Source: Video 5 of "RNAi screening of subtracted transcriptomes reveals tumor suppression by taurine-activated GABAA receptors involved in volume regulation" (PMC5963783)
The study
The authors screen shRNA libraries for genes that affect growth of mouse embryonic fibroblasts (MEFs) without anchorage, and test whether taurine and GABA A receptors play a part in cell volume regulation and proliferation.

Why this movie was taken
It is one of a set of live recordings of cells under different drug treatments. It shows attached DKO MEFs (lacking pRb and p107) exposed to taurine (500 µM in the figure legend) together with L655703 (100 nM), described as a specific antagonist of the GABA A receptor subunit GABRA5. Cells on coated glass cover slips were loaded with calcein-AM, a green dye that fills the cytosol, and continuously perfused with saline. Single-panel fluorescence time-lapse; the methods give one image every 25 s. No clock or scale bar is visible in the two frames supplied, and the moment of drug addition is not stated.

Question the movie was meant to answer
Do cell shape and the distribution of the cytosolic dye change, or stay the same, during exposure to taurine plus L655703?

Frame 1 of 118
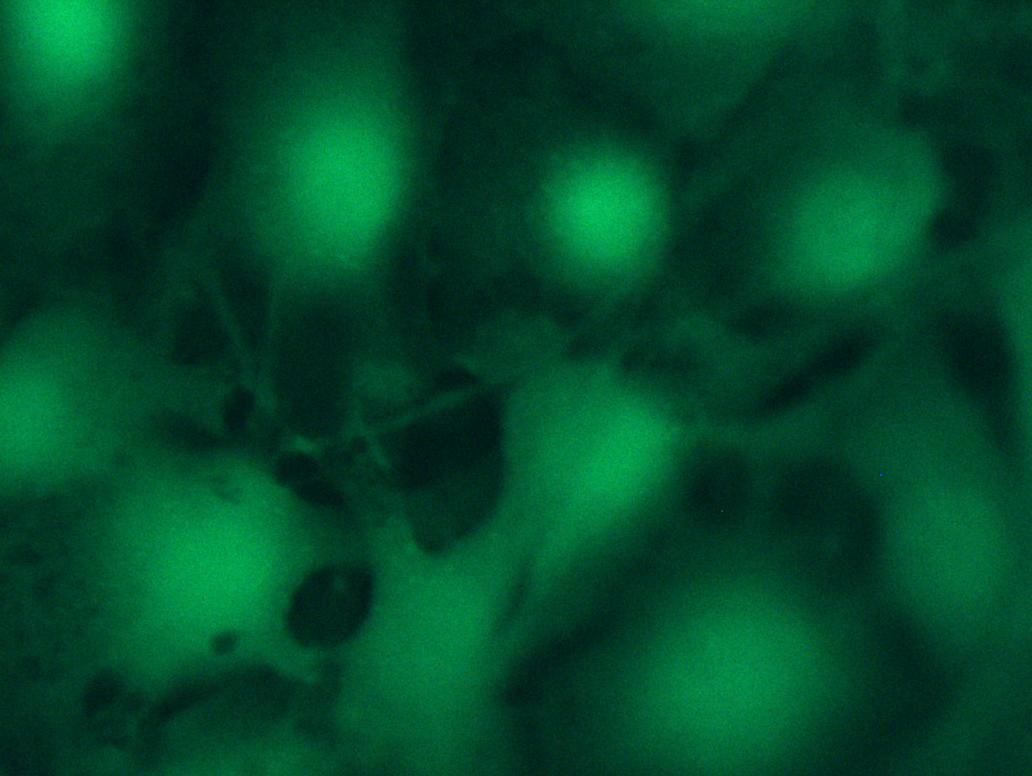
These fibroblasts lack pRb and p107, two brakes on cell-cycle entry, and form a crowded, attached layer whose volume depends on the balance of ions, organic osmolytes and water across the plasma membrane. Taurine can act both as an osmolyte that cells take up or release and, in other systems, as an agonist of GABA A receptors, which are ligand-gated chloride channels. Opening them lets chloride move down its electrochemical gradient; if potassium or sodium accompanies it, water follows and the cell shrinks or swells. The study uses L655703 as a GABRA5 antagonist. If it is the ligand usually written L-655,708, other work describes it as a partial inverse agonist [PMC2814005], which would reduce rather than fully block the part of a taurine response that needs GABRA5. The test is whether shape and dye distribution hold steady with both present.

The cells now appear alive with intact membranes: their esterases have cleaved calcein-AM, and they retain the calcein. Signal peaks over the cell bodies, probably because the cytoplasm is thickest there, and fades into thin, spread lamellae. Fine processes bridge neighbours, and sharp-edged dye-free ovals lie beside the cell bodies, probably gaps between cell margins, though large vacuoles cannot be excluded. One cell body is compact and round, but I see no clear blebbing. Since the time of drug addition is unknown, this is a reference state, not necessarily an untreated one.

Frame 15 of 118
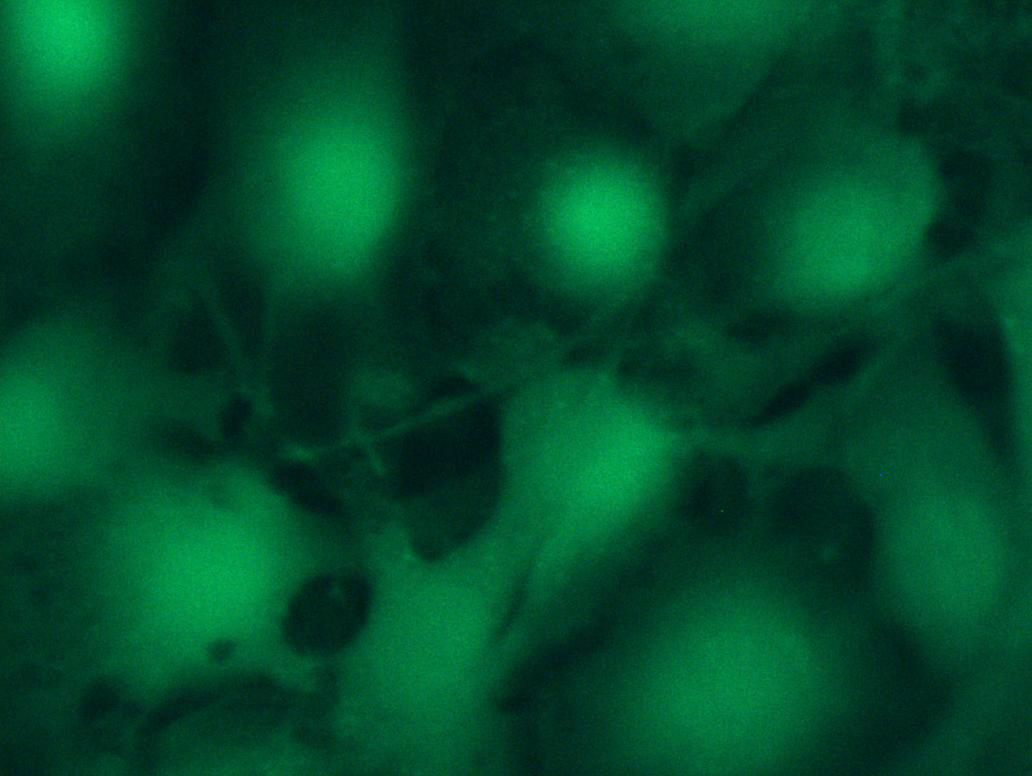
The fibroblasts are holding their volume and attachment: over about six minutes, if the movie keeps every 25 s image, no cell clearly swells, shrinks, rounds up or blebs. Cell bodies keep their outlines and their calcein, so the membranes remain intact. The dye-free ovals beside them neither close, as spreading or swelling neighbours might make them do, nor widen, as retracting margins would. The compact round cell stays round without dividing or detaching. All cells move together by a small amount, which is stage drift rather than migration.

The fine processes bridging the central gap persist, with slight changes at their branched end. These could be ordinary actin-driven remodelling, but a small focus change could also explain them.

Ion and osmolyte fluxes are therefore probably near balance. That fits blocked GABRA5 signalling, but would look the same if the drugs had not yet arrived or if volume changed too modestly to show in these blurred cell bodies.

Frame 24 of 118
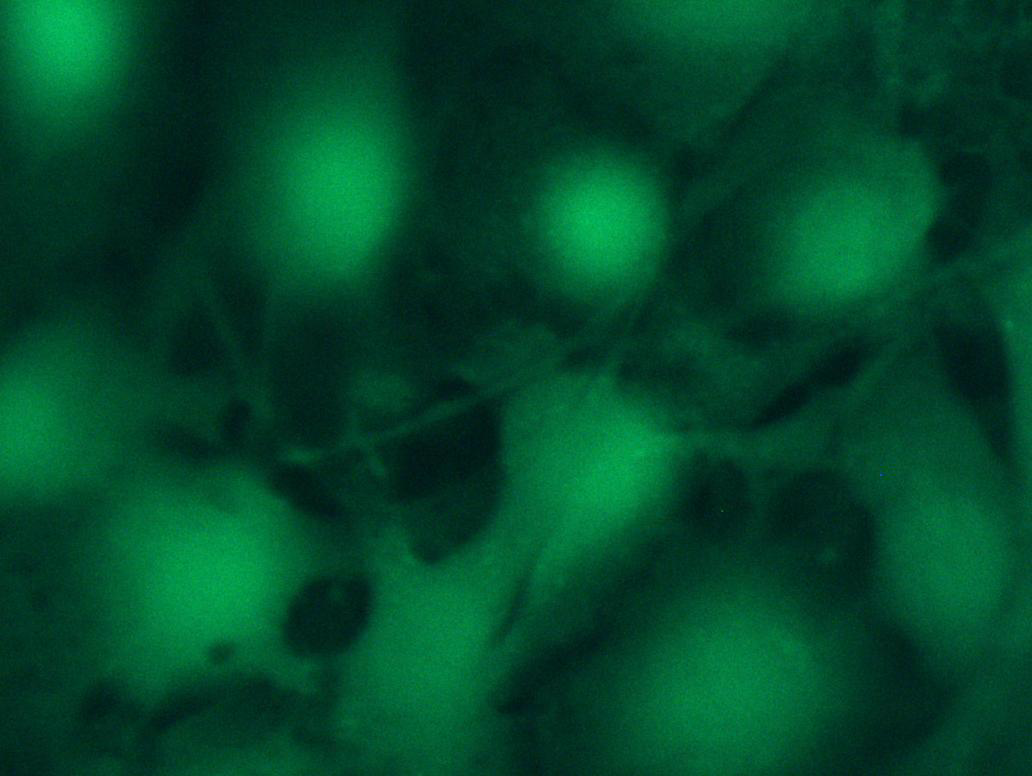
The fibroblasts remain in a volume steady state for roughly another four minutes, if the 25 s interval holds. Cell bodies keep their shape and calcein, the compact cell stays round without blebbing or dividing, and the dye-free gaps keep their outlines, so neither contraction nor spreading is pulling the margins apart or together.

The fine processes stay attached across the central gap but look softer, as does the edge of the round cell. Several unconnected structures blurring together points to a slight focus change, which favours that explanation over actin remodelling for the earlier changes at the branched end. It also means that the round cell's slightly broader outline is not good evidence of swelling.

Steady calcein brightness argues against major leakage, but is a weak volume test here: swelling dilutes the dye while thickening the cell, so the signal collected through its depth could barely change. The stability fits GABRA5 block, without showing that taurine has arrived.

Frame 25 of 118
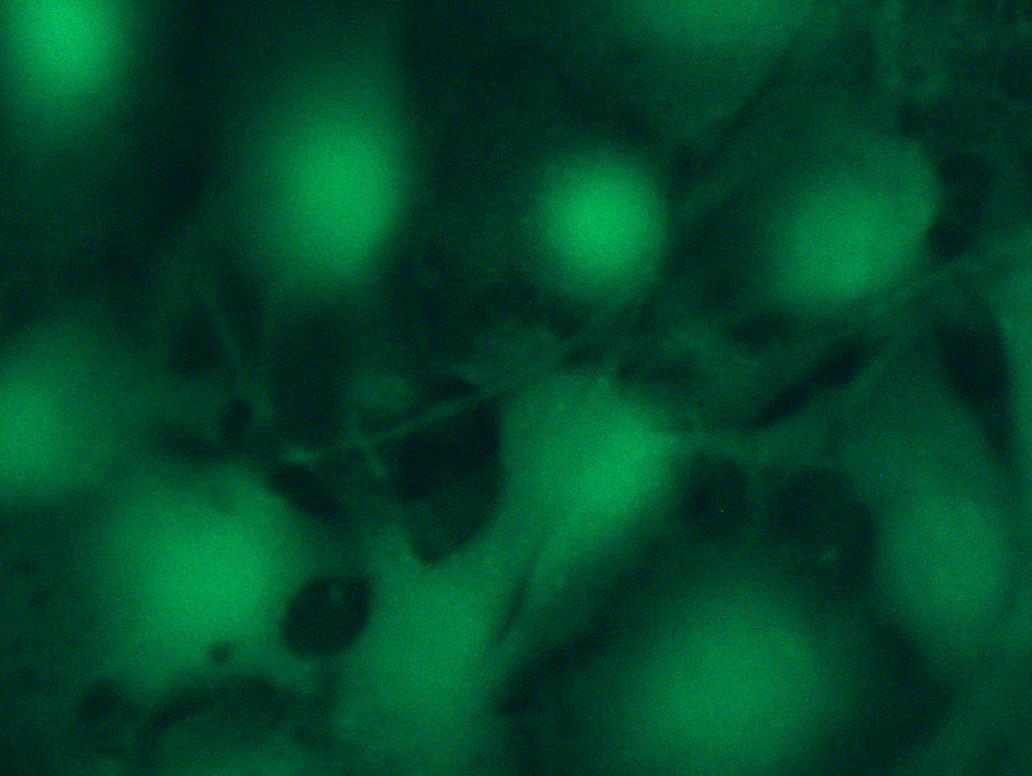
The fibroblasts show no volume or shape response from one image to the next. Cell bodies hold their outlines, the round cell neither blebs nor divides, and the dye-free gaps keep their borders. Calcein dims by about 3% in every cell at once, many times more than between most neighbouring images. A step shared by cell bodies and thin lamellae alike is unlikely to be leakage or swelling; bleaching during a pause with the lamp on would explain it, so this interval may be longer than 25 s.

The fine processes across the central gap and those near the left-hand cells look slightly crisper together. Separate cells are unlikely to remodel their actin in step and so quickly, so this partial reversal of the earlier softening supports a focus shift, perhaps a refocus during the same pause. The short side branch shows no convincing growth.

Water can cross the membrane within seconds, but net volume change also depends on slower solute fluxes, often over minutes. This stability therefore adds little to the case for GABRA5 block, and still cannot show whether taurine has reached the cells.

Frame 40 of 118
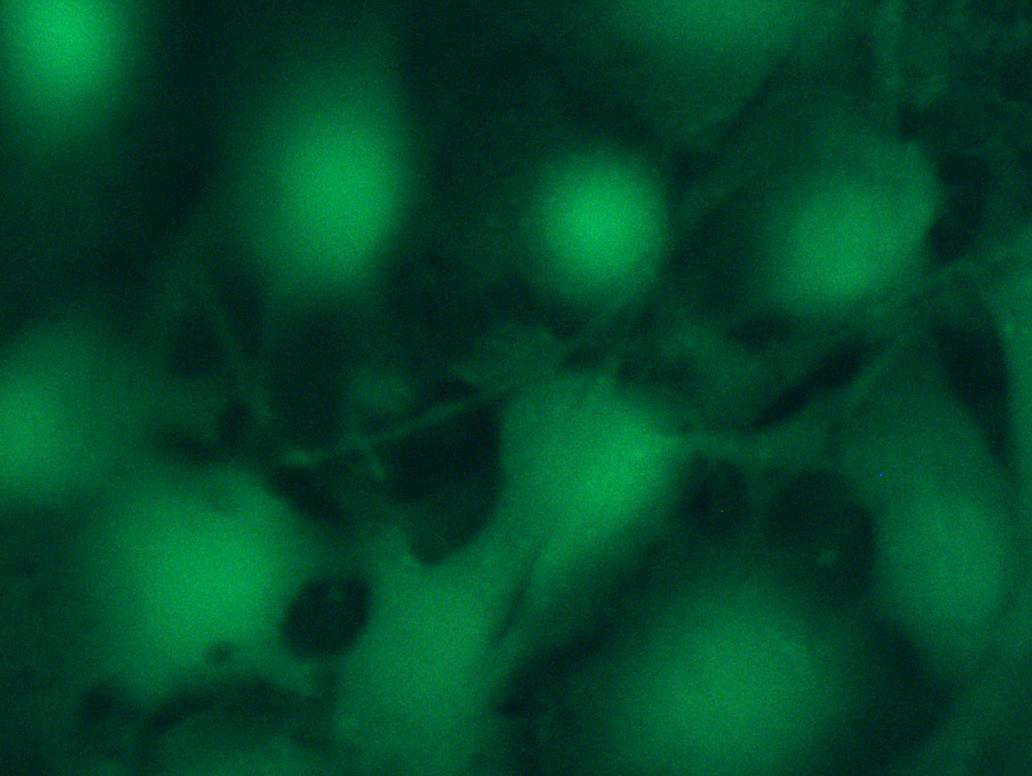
The fibroblasts keep their volume and attachment for about another six minutes, bringing the steady period to roughly 16 minutes if every 25 s image is kept. No cell body shows sustained swelling, shrinkage or blebbing, and the gap borders hold. This longer record is a better test than the single interval before it, because net solute movement often changes cell volume over minutes. It argues against a large ongoing response, but cannot separate GABRA5 block from taurine being absent or ineffective here.

The process crossing the central gap and its short side branch also persist, so the cells have not withdrawn these thin extensions. Small differences in their sharpness do not amount to growth.

The compact cell stays round and undivided. Mitosis in cultured mammalian cells can outlast this period, so mitotic rounding remains possible, as does weak spreading; calcein does not show chromosomes and cannot decide between them.

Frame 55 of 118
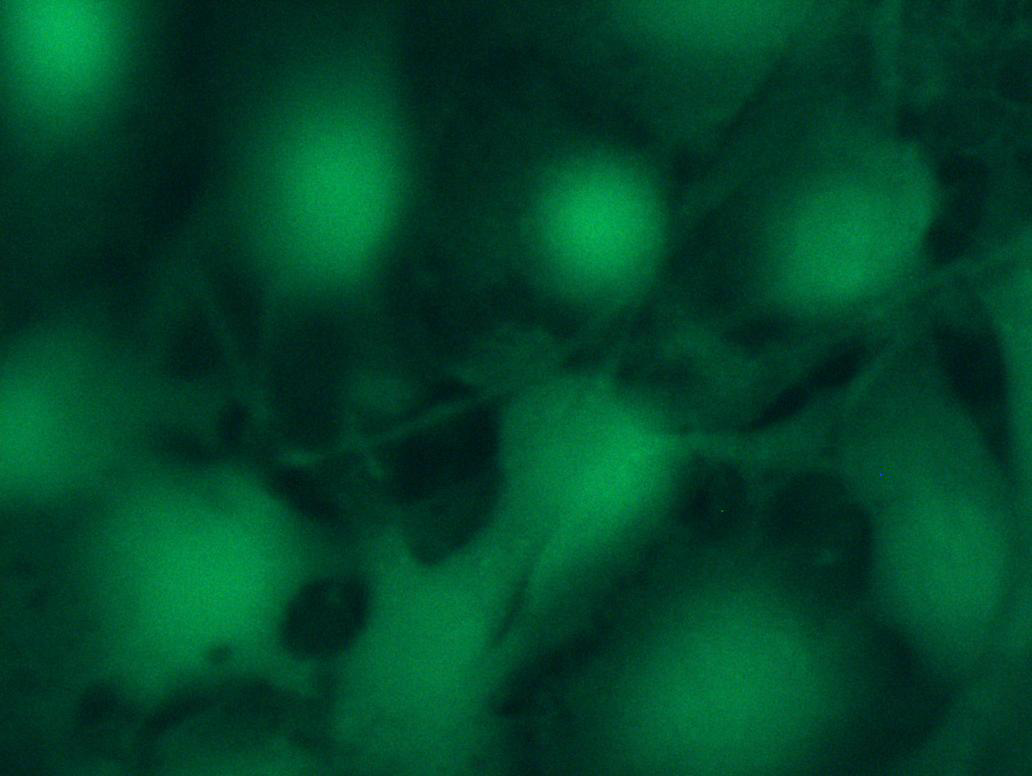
The fibroblasts stay in volume steady state for roughly another six minutes, about 22 in all if every 25 s image is kept. No cell body passes through even a brief swelling and recovery, so there is no sign here of the regulatory volume decrease that many mammalian cells use to correct swelling by releasing potassium, chloride and organic osmolytes. Holding volume is still active work: in animal cells generally, the sodium-potassium pump offsets the steady ion leak that would otherwise draw in water. Retained calcein and unchanged outlines suggest that this balance persists.

The thin lamella beside the central cell keeps its ruffled margin, and the neighbouring gaps neither widen nor fill. The short side branch looks slightly fainter, but does not clearly retract. The compact cell remains round and undivided.

A large, slowly developing response is now less likely, although GABRA5 block remains only one explanation without a taurine-only comparison and a known addition time.

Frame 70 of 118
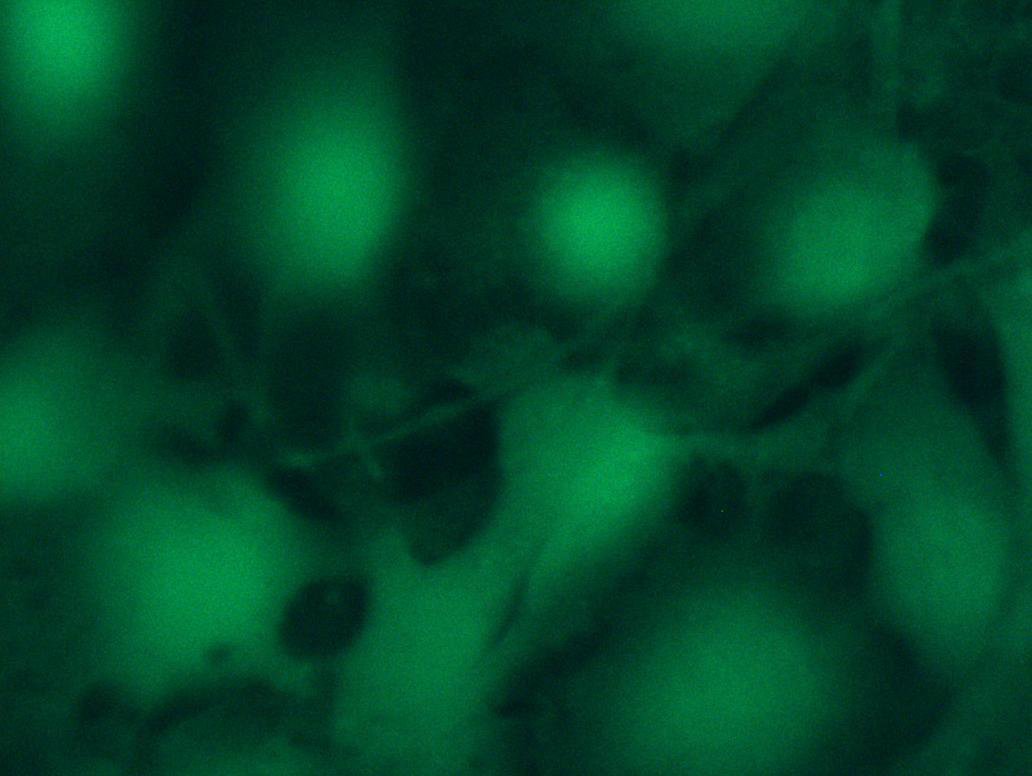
The fibroblasts keep their volume and shape for roughly another six minutes, about 29 in all if every 25 s image is kept. Cell bodies and gap borders show no progressive change, and the compact cell stays round and undivided. Calcein has not stayed perfectly steady: most cell bodies are now roughly 10 to 18% dimmer than at the start. The loss is gradual and broadly shared across cells, as photobleaching would make it, so it gives no sign of membrane failure in any one cell. Continuous perfusion would carry away calcein that escaped, so a leaking cell should fade faster than its neighbours. None clearly does.

The short side branch on the bridging process persists, about as faint as six minutes ago, without withdrawing. The lamella beside the central cell does not advance or retreat clearly. Fibroblast edges often move over minutes in other cultures, so protrusion and retraction are probably balanced here, perhaps because crowding limits spreading.

This fits GABRA5 block preventing a taurine response, but nothing in this interval shows when, or whether, taurine reached the cells.

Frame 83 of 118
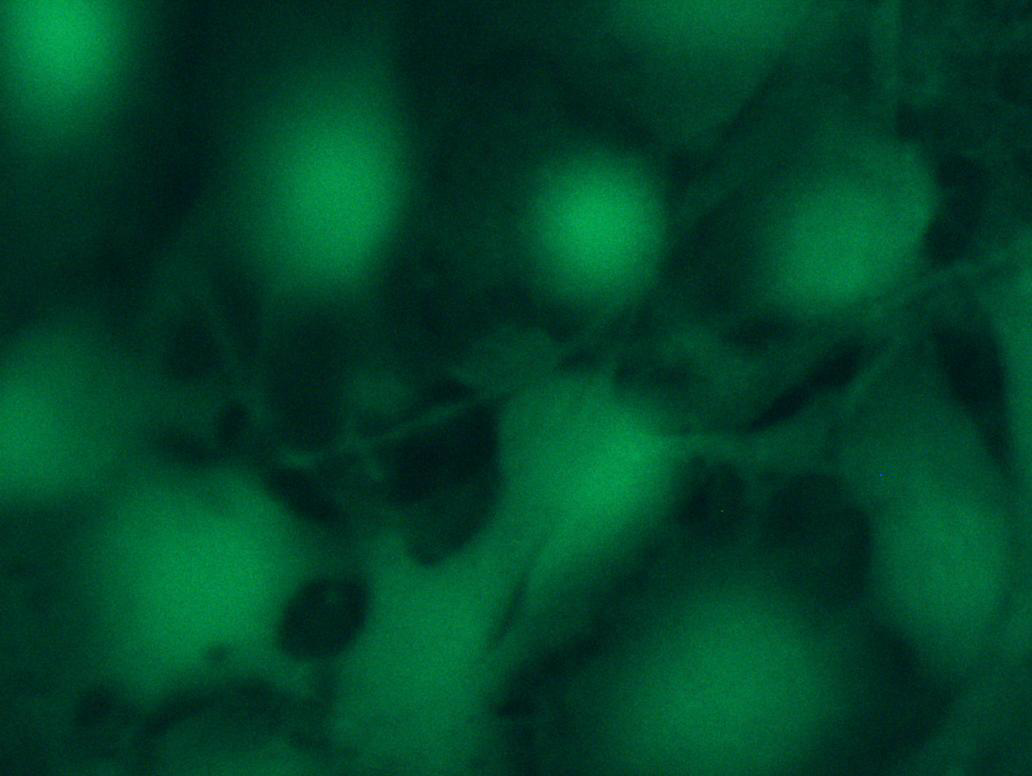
The fibroblasts stay in volume steady state for roughly another five minutes, about 34 in all if every 25 s image is kept. Cell bodies and gap borders hold, calcein fades only slowly and in all cells together, and the compact cell remains round, attached and undivided. Its edge and the bridging process with its side branch look much as they did, with no sign of swelling or withdrawal.

This stability does not test GABRA5 alone. At 500 µM, taurine adds only about 0.5 mOsm to a saline that is typically near 300 mOsm, so its direct osmotic pull should be negligible. A visible response would probably need channel opening, other signalling, or slow uptake through sodium-coupled taurine transporters, which L655703 is not expected to block. No large uptake-driven swelling is evident here, but a modest volume gain could escape detection in these blurred cells.

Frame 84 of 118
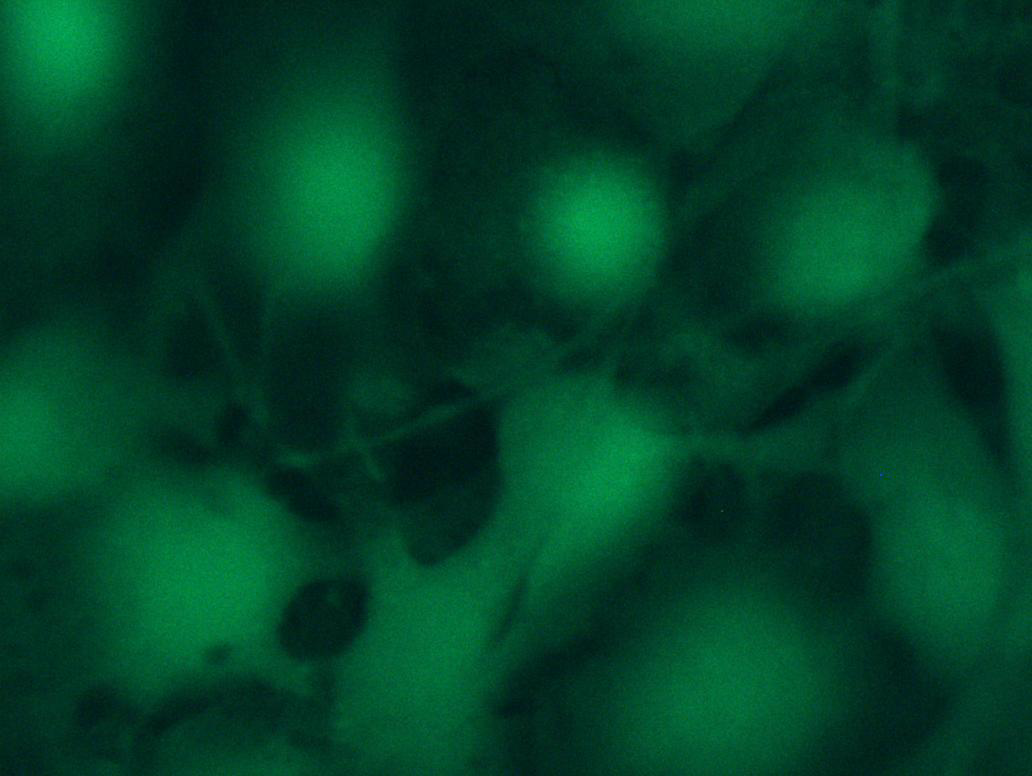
The fibroblasts show no volume or shape response from one image to the next. Cell bodies and gap borders hold, and the compact cell remains round and undivided. Calcein again drops by about 3 to 5% in all the cells in a single step. Cells of such different thickness are unlikely to leak or swell by the same amount at once, so bleaching during a pause is more likely, and this interval may exceed 25 s.

The process crossing the central gap, its short side branch and the fine processes near the left-hand cells all look crisper together. This supports the earlier reading that their softening was a focus shift, since separate cells would hardly regrow or tighten their extensions in step.

The sharper view also shows the bridging process still continuous, with no new row of beads along it. In other cells, notably neurons, thin processes can bead when they swell osmotically or when their cytoskeleton fails. Its smooth outline therefore weakly supports osmotic balance, in a structure clearer than the blurred cell bodies, but does not show whether GABRA5 block is responsible.

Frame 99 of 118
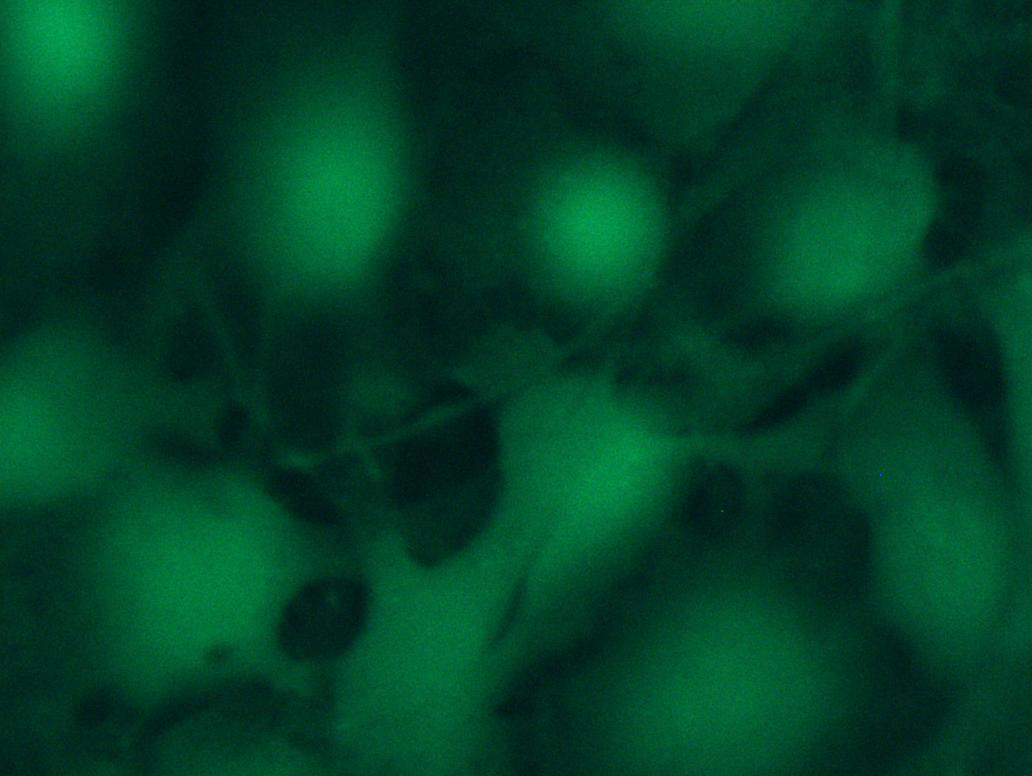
One cell has begun to lose its calcein while its neighbours keep theirs. The left-hand cell body dims by about 8% over roughly six minutes, against 2 to 3% in most other cells, and its thin lamella fades even more. Photobleaching should affect neighbours alike, so this cell is probably leaking or exporting dye. It shows no bleb and no clear outward spread, and swelling alone would dilute the calcein without removing it from the cell's depth. The neighbours do not brighten, so transfer through gap junctions is not evident.

The rest of the fibroblasts remain in volume steady state, about 41 minutes in all if every 25 s image is kept. The oval gaps neither close nor clearly widen, and the bridging process and its side branch persist without beading or withdrawal.

The compact cell is still round and undivided. Mitotic rounding in many cultured cells ends within about an hour, so this longer wait makes a normal mitosis somewhat less likely, with weak spreading or a delayed division as alternatives.

Open GABA A channels need not change volume: if chloride is near its electrochemical equilibrium, little net salt or water moves. The stability of most cells fits the antagonist idea but does not isolate it.

